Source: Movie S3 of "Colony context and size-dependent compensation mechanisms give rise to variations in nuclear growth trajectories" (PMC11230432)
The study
The authors film colonies of human induced pluripotent stem (hiPS) cells, which grow as tightly packed epithelial monolayers, to measure how the size and shape of individual nuclei change over time and how much this varies between nuclei.

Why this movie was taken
It is part of the basic imaging dataset. Three untreated colonies of different starting size were filmed; this is the "Large" one (starting area about 110,800 µm²). Left: one centre slice in transmitted-light bright-field. Right: maximum intensity projection of the same 3D stack, showing mEGFP-tagged lamin B1, a nuclear lamina protein that outlines each nucleus in interphase. 20x/0.8 NA spinning-disk confocal, 42 planes per stack, acquired every 5 min for about two days without a medium change; only about half the frames in this file are distinct, so the displayed step may be 10 min. The printed clock (hrs:min) runs from 00:00 to 47:20. Scale bar 50 µm. Blurry dark spots in bright-field are dust on the plate lid.

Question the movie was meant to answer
How do the colony and its nuclei look, and what changes, if anything, over two days?

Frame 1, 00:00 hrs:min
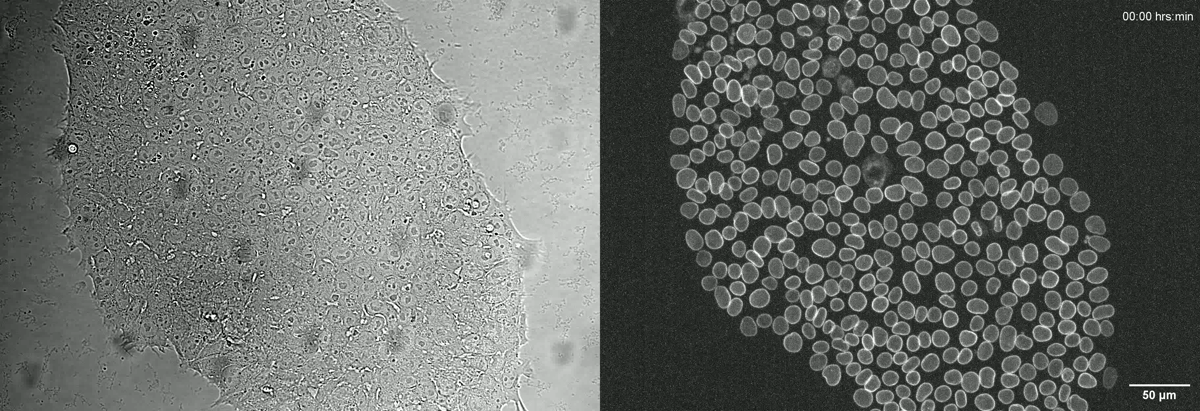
These human stem cells live as one epithelial sheet, held together by cell-cell junctions and anchored to a coated surface, with free space beyond the colony's margins. Lamin B1 sits under the inner nuclear membrane, so the mEGFP tag traces each nucleus. In cycling cells generally, nuclei grow through interphase, the lamina disassembles in mitosis, and lamin B1 reassembles around the daughters' chromatin. With no treatment, the movie asks how nuclear size and shape follow that cycle, and how they change as the colony expands and crowds.

The colony is already a continuous, proliferating sheet of several hundred cells that runs beyond the field. Most nuclei are in interphase, with smooth, closed, round-to-oval lamin rims. Their areas differ severalfold, as expected if the cells cycle out of step, though height and tilt also affect projected area. A few cells show diffuse lamin B1 without a crisp rim, probably in mitosis, and one pair of slim, parallel nuclei in the interior looks like newly separated daughters. At the margin, cells extend thin, pointed protrusions onto bare substrate, and several nuclei there have dimmer rims, probably because they lie flatter in more spread cells and present less lamina edge-on. Spacing is still uneven, so the sheet has room to become denser.

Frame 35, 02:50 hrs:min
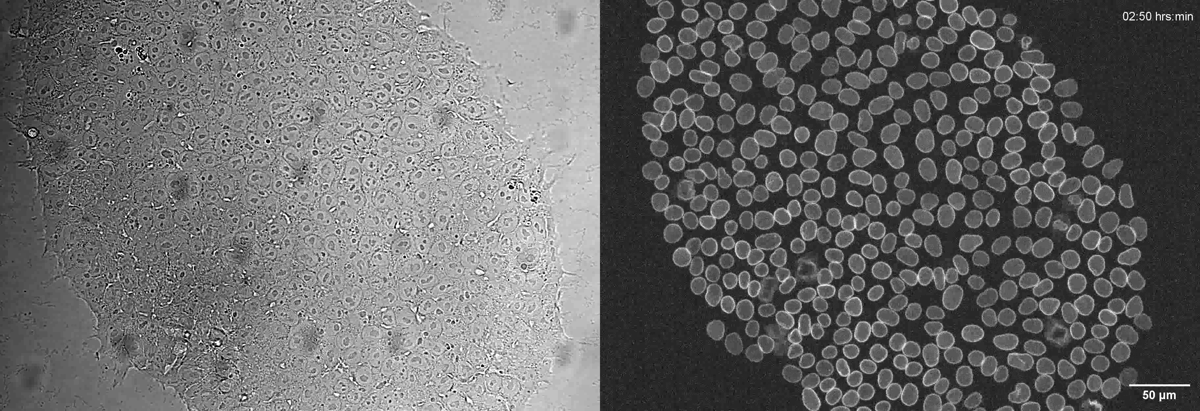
The colony is spreading outward on both flanks, probably through cell crawling and flattening more than through added cells. Both margins have advanced roughly 25-40 µm while fine protrusions came and went along them, and interior nuclei are spaced farther apart: their density falls by about a fifth. Proliferation alone would not loosen the sheet this way, so the cells are probably pulling on one another through their junctions as the edge cells crawl, each taking up more substrate. Interior nuclei broaden from about 142 to 160 µm² in projection, and the height map made from the same colony's 3D segmentation shows the median height falling from about 6.9 to 6.3 µm. Many nuclei are therefore flattening, not only growing through interphase.

Division continues asynchronously. Scattered cells disperse lamin B1 into a haze around a darker centre, probably where condensed chromosomes exclude it, and small closed nuclei appear within about half an hour. The slim interior pair soon gave way to small rounded nuclei, supporting its reading as new daughters. Death is sparse: dark granules gather just inside the right margin by 01:20 and in the upper left interior by 02:00, probably remains of single cells.

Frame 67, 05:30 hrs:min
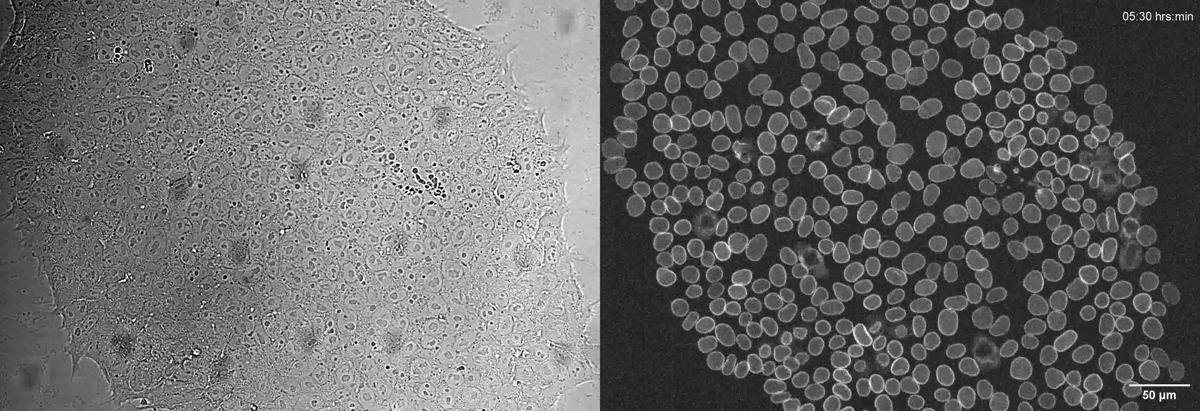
The colony keeps spreading, and its interior loosens further while cells go on dividing. Both flanks have gained roughly another 20-35 µm and gaps between interior nuclei have widened, especially toward the left flank. Many nuclei there are broad ovals. Near the upper right flank, small nuclei remain crowded, so stretching is uneven.

Mitotic entry is now easier to follow. One nucleus carries a lamina crease for at least 25 minutes, then disperses lamin B1 around a dark centre by 05:05, and two small nuclei occupy its place by 05:30. Two large neighbours now have bright, crumpled laminae, probably caught as the envelope tears early in mitosis; in other cells, spindle microtubules help pull it apart.

Between 04:35 and 05:05, a scatter of dark granules appears in the right interior, with bright lamin B1 fragments alongside. A cell has probably died there, perhaps by apoptosis, though debris settling from above could contribute. The surrounding sheet stays continuous.

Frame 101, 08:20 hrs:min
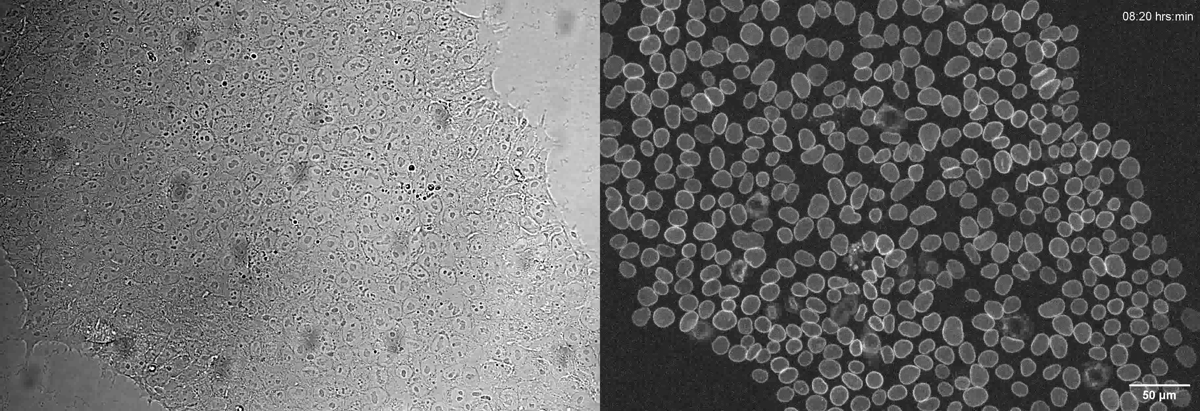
The colony's spreading has become uneven, while divisions fill in its interior. The left flank advances roughly another 20-30 µm, and the lower right also moves outward. The upper right margin, however, stalls and pulls inward into a notch, so crawling probably no longer outpaces junctional and cortical tension there. The interior no longer clearly loosens, perhaps because new daughters offset the stretching.

Cells were dividing in unusual numbers around 06:55, when lamin B1 hazes became more numerous, probably a chance cluster of cycles. In the right interior, one nucleus crumples at 06:00, disperses its lamina around a dark centre by 06:25, and small, slim nuclei appear nearby by 06:55. Small, smooth nuclei later populate this region as daughters round up and probably re-expand.

The earlier lamin fragments are gone by 06:55, while the dark granules thin more slowly without leaving a hole. Neighbours may be engulfing them, or they may be drifting away. A refractile, rounded body at the lower left margin around 07:25 becomes a rough clump, possibly a dying cell.

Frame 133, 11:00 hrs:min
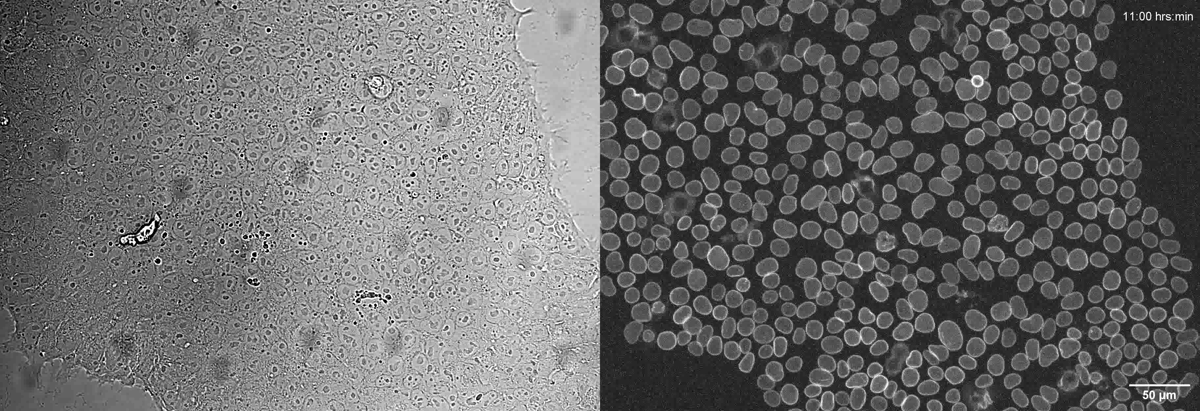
The colony recovers its lost ground and evens out its outline while turning over cells inside. Cells at the upper right refill the notch, moving roughly 30 µm outward, so the earlier stall was temporary. The left flank also gains ground, and division roughly balances stretching, since interior spacing changes little.

Near the upper right, a nucleus creased at 08:45 and a neighbour give way to two lamin B1 hazes by 09:15. Four small nuclei lie there by 09:40 and look smoother by 10:05, fitting two adjacent divisions with lamina reassembly within half an hour.

Cells also die. In the left-centre interior, broken, bright lamin B1 at 08:45 comes with dark granules that become rounder over the next two hours. In the lower interior, compact, bright lamin B1 appears at 10:05; by 10:35 it is gone and dark granules mark the spot, probably apoptotic remains. In the left interior, a refractile body appears over a mitotic haze at 08:45 and becomes a large rough clump by 09:15 that stays, possibly a cell expelled during division. A refractile body carrying a small, intense lamin ring overlies intact nuclei from 10:05, probably an extruded or settled dead cell. The lower left clump becomes two wedge-shaped pieces at 08:45 and is gone by 09:15, either carried off or flattened back into the margin.

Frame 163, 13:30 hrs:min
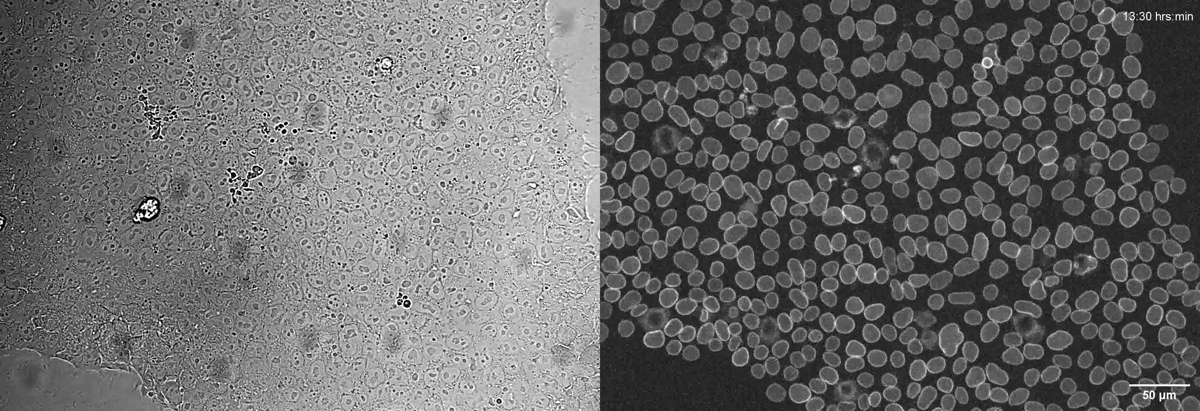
The colony keeps spreading while losing several interior cells, and divisions keep replenishing the sheet. Cells at the upper right carry the margin roughly 25 µm outward; the lower left also advances, though unevenly.

Deaths now follow a repeatable order: lamin B1 becomes compact and bright, then dark granules mark the same spot. In the left-centre interior this happens between 12:40 and 13:30, and nearby between 13:05 and 13:30. That supports apoptosis, in which caspases cleave lamins and the nucleus fragments, over settling debris. Neighbours keep the sheet continuous. The cause of this local cluster is unclear.

Division timing remains steady. Near the right flank, a cell holds lamin B1 as a haze around a dark centre at 13:05; by 13:30 two small, faint nuclei lie side by side, probably daughters caught mid-reassembly. The intense lamin ring persists while a nucleus beside it divides, supporting a dead remnant lying on the sheet.

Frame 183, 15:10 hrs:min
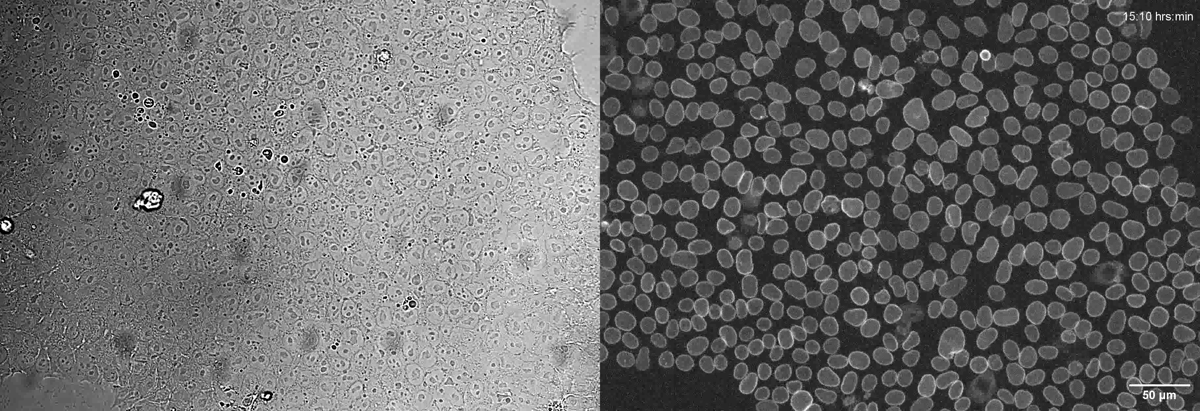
The colony keeps advancing into its lower left gap, where margin cells gain roughly 20 µm, while divisions continue among the cells just behind. Spreading and proliferation therefore still go on together. The sheet is uneven: cells behind the lower left gap are packed more tightly than the rest, at about 35 nuclei per 10,000 µm² against about 25 in the centre, and the height map of the same colony shows taller nuclei at this corner, probably because cells gather behind a slow margin.

One left-interior cell now shows nearly the whole lamina cycle. Its lamin B1 is crumpled at 14:35 and a haze around a dark centre by 14:55; two small, faint discs lie there at 15:10, probably daughters rebuilding their envelopes. Near the lower left margin, another nucleus crumples at 14:05 and disperses by 14:20. This supports reading the bright, crumpled stage as mitotic entry, with the lamina disassembled only briefly.

The left-centre dead-cell remains break into separate, rounder granules and their lamin fragments largely fade, so clearance or dispersal is under way and the sheet remains closed. Compact, bright lamin B1 in the upper interior at 15:10 may mark another death, but no granules accompany it yet, so early mitosis remains possible.

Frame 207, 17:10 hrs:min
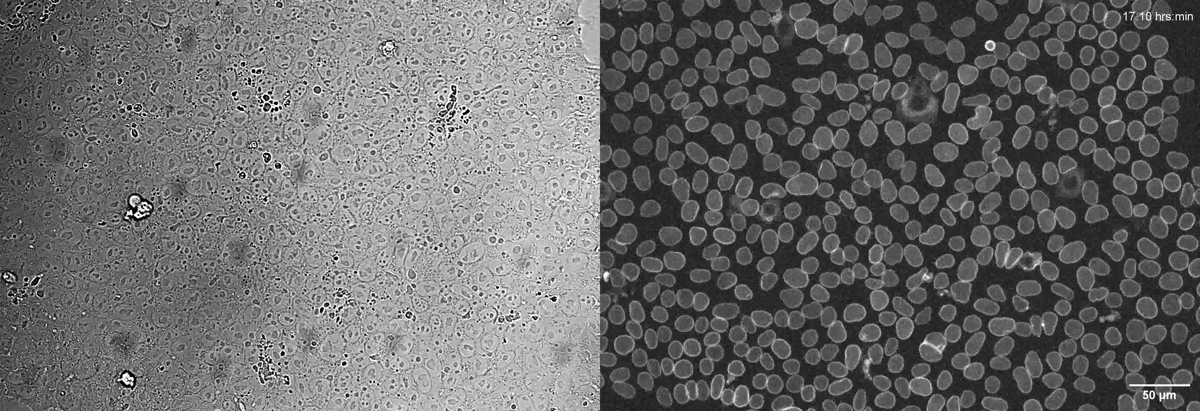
Cells at the margin close the lower left gap by 17:10, and the upper right edge also moves almost out of view. The field is now nearly all interior sheet, so further spreading will be harder to follow here.

Cell death becomes more frequent: about half a dozen new granule clusters appear in separate places between 15:50 and 17:10. The uncertain compact lamin B1 in the upper interior was a dying cell, since it fragments and dark granules follow by 15:50. Near the lower right, another nucleus repeats this order within 20 minutes, again fitting apoptosis. Nuclear spacing has not clearly tightened, so crowding is not an obvious cause; light exposure, mitotic errors or normal stem-cell turnover are possible. Neighbours still leave no lasting hole.

Division keeps its pace. A left-interior nucleus crumples at 15:30, disperses lamin B1 around a dark centre at 15:50, and leaves two small, uneven nuclei at 16:10 that are smoother by 16:30. A giant nucleus in the upper interior also enters mitosis. It has reached about 420 µm² in projection, well over twice the typical 175 µm², probably because the cell is polyploid after an earlier failed division. It is creased by 16:10 and forms an unusually wide haze at 16:50 that still holds at 17:10.

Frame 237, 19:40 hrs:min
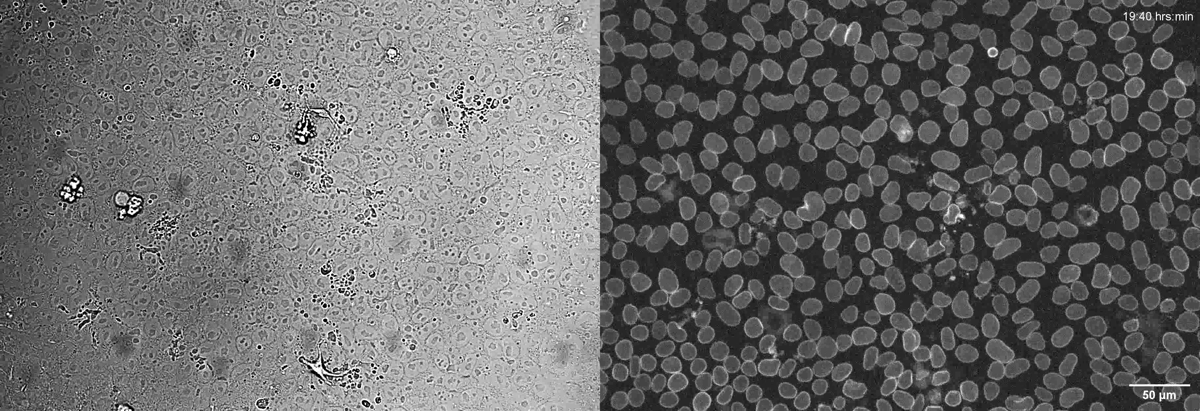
The sheet keeps losing cells, and at least two losses are tied to the mitosis of giant nuclei. In the upper interior, the giant's wide lamin B1 haze loses its dark centre between 17:20 and 17:30, and by 17:35 a refractile, rounded body sits there. In the lower interior, a second giant nucleus of about 450 µm², enlarged for hours, crumples at 17:15 and bursts into a wide haze by 17:25; no closed daughters follow, and a refractile body lies there at 18:00. Both cells were probably expelled after failed mitosis. Their size suggests an extra genome, which would favour abnormal spindles; in other human pluripotent stem cells, mitotic errors are common and mitotic arrest or grossly abnormal division readily triggers apoptosis [PMC6411485]. The upper body becomes a rough clump, but the lower one takes a pointed, star-like shape by 18:25-19:40, so it may not have died at once.

Other cells follow the earlier apoptotic order: near the centre, bright lamin B1 fragments at 19:15 become a wider scatter by 19:40, with dark granules alongside. New granule clusters also appear in the left interior.

Cells still enter mitosis elsewhere, and neighbours keep the sheet closed. It is still thinning: central nuclear density falls about a tenth and typical nuclei broaden from about 178 to 197 µm², so division does not keep up with loss and stretching.

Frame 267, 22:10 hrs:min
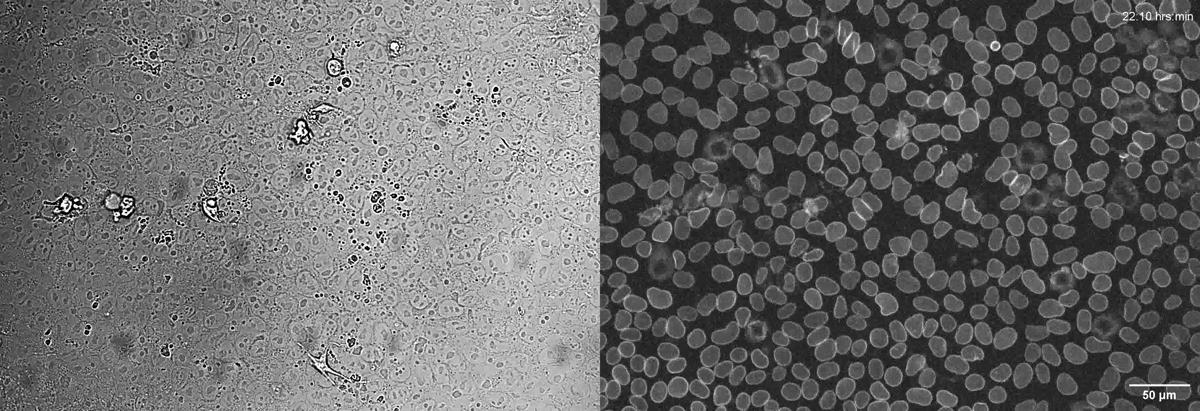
More cells are dividing at once, mainly in the right interior, while the sheet keeps clearing its dead. Four neighbours there hold lamin B1 as haze around dark centres at 20:30; by 22:10 about ten such cells are scattered across the field. They may descend from recent common ancestors and so share cycle timing, or this may be a chance cluster. One cell fits complete mitosis within 50 minutes: its lamina is crumpled at 19:40, an elongated haze at 20:05, and two small nuclei lie there by 20:30.

A third giant nucleus, about 430 µm² and in the left-centre interior, also fails. It forms a wide haze by 19:55 that lasts about 45 minutes; bright, clumped lamin B1 and a refractile body mark the spot by 21:20. With the two giants before it, this suggests that oversized cells are especially prone to being lost in mitosis.

Another irregular division probably succeeds. In the upper interior, a nucleus crumples at 20:30 and is diffuse by 20:55, but a folded, closed rim is back at 21:20 and separate, smoother nuclei lie there by 22:00. The refractile body close by at 22:10 therefore more likely comes from an earlier death beside it. Lamin fragments near the centre largely fade by 21:20 as the granules there become rounder and separate, again suggesting clearance. The sheet stays closed, with little net change in spacing.

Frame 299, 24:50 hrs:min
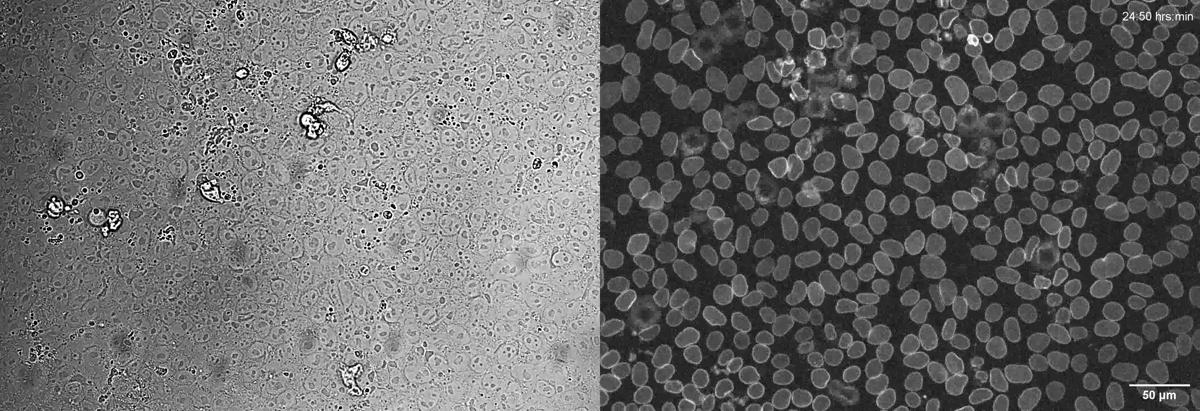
The sheet loses another cluster of cells in its upper interior, while neighbours there enter mitosis together. Lamin B1 fragments scatter at 23:30, and dark granules fill the same spot by 23:55, the established apoptotic order. Just above, several nuclei crumple at 24:25; by 24:50 hazes around dark centres lie among bright fragments, so divisions and deaths are mixed here, and a link between them is plausible but unproven.

One death follows a different route. Beside the small, intense lamin ring, a nucleus shows a bright, smooth oval rim at 23:30 and shrinks to a compact, intense body by 23:55, with no mitotic haze seen. It probably condensed in interphase, which supports the ring as a similar dead nucleus.

Clearance differs by place: granules in the right interior thin out, whereas refractile clumps with lamin B1 persist over intact nuclei, probably because expelled remains escape engulfment. Most earlier right-side hazes give way to small, closed nuclei by 22:35, fitting completed divisions. The sheet stays closed, without clear crowding.

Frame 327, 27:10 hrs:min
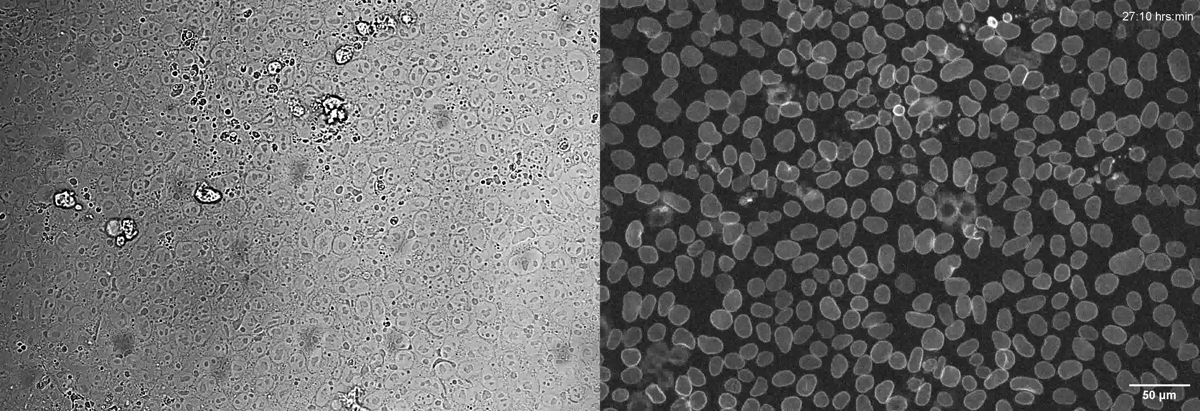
Most cells in the mixed upper-interior cluster complete division, even with neighbours dying among them. Their lamin B1 hazes of 24:50-25:15 give way by 25:35-26:00 to small nuclei, some crumpled at first and many smoother by 26:25. That weakens the suggestion that local deaths and failed divisions were closely linked here. Cells just below enter mitosis next: hazes around dark centres at 26:25-26:45 leave small, faint nuclei by 27:10, when two more cells disperse their laminae side by side. Similar cycle timing among related neighbours could explain this, though chance could too.

Deaths continue. Beside the largest refractile clump, broken lamin B1 at 26:00 becomes scattered specks with dark granules by 26:25, again fitting apoptosis. In the right interior, an elongated granule cluster at 26:25 disperses by 27:10. A small, intense lamin ring appears in the upper interior by 26:25 and persists, probably a condensed dead nucleus, though its origin is unseen. The sheet remains closed, and spacing has not clearly tightened.

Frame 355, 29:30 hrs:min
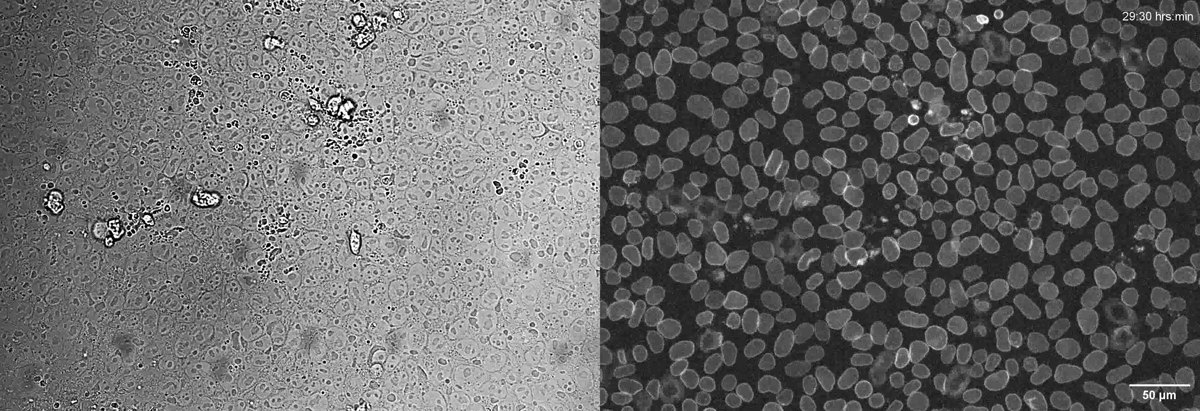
Two more cells die in the central interior while divisions continue around them. Their lamin B1 is bright and broken at 28:20 and scatters by 28:45-29:05, as dark granules fill the same area, again fitting apoptosis. A refractile, angular body with compact lamin B1 also appears near the centre at 27:35, then becomes spindle-shaped and persists. Mitotic cells lay beside it at 27:10, so one may have died and been expelled, but its origin is not clear.

Neighbours still divide successfully. One nucleus is crumpled at 27:10, a haze around a dark centre at 27:35-27:55, and gives way to small, narrow nuclei by 28:20. By 29:30 several similar hazes are scattered across the field, so mitosis is not confined to one cluster. Many daughters in the upper interior look rounder and smoother, fitting recovery after envelope reassembly. Right-interior granules thin further, suggesting clearance or dispersal. The sheet stays closed, with little net change in spacing.

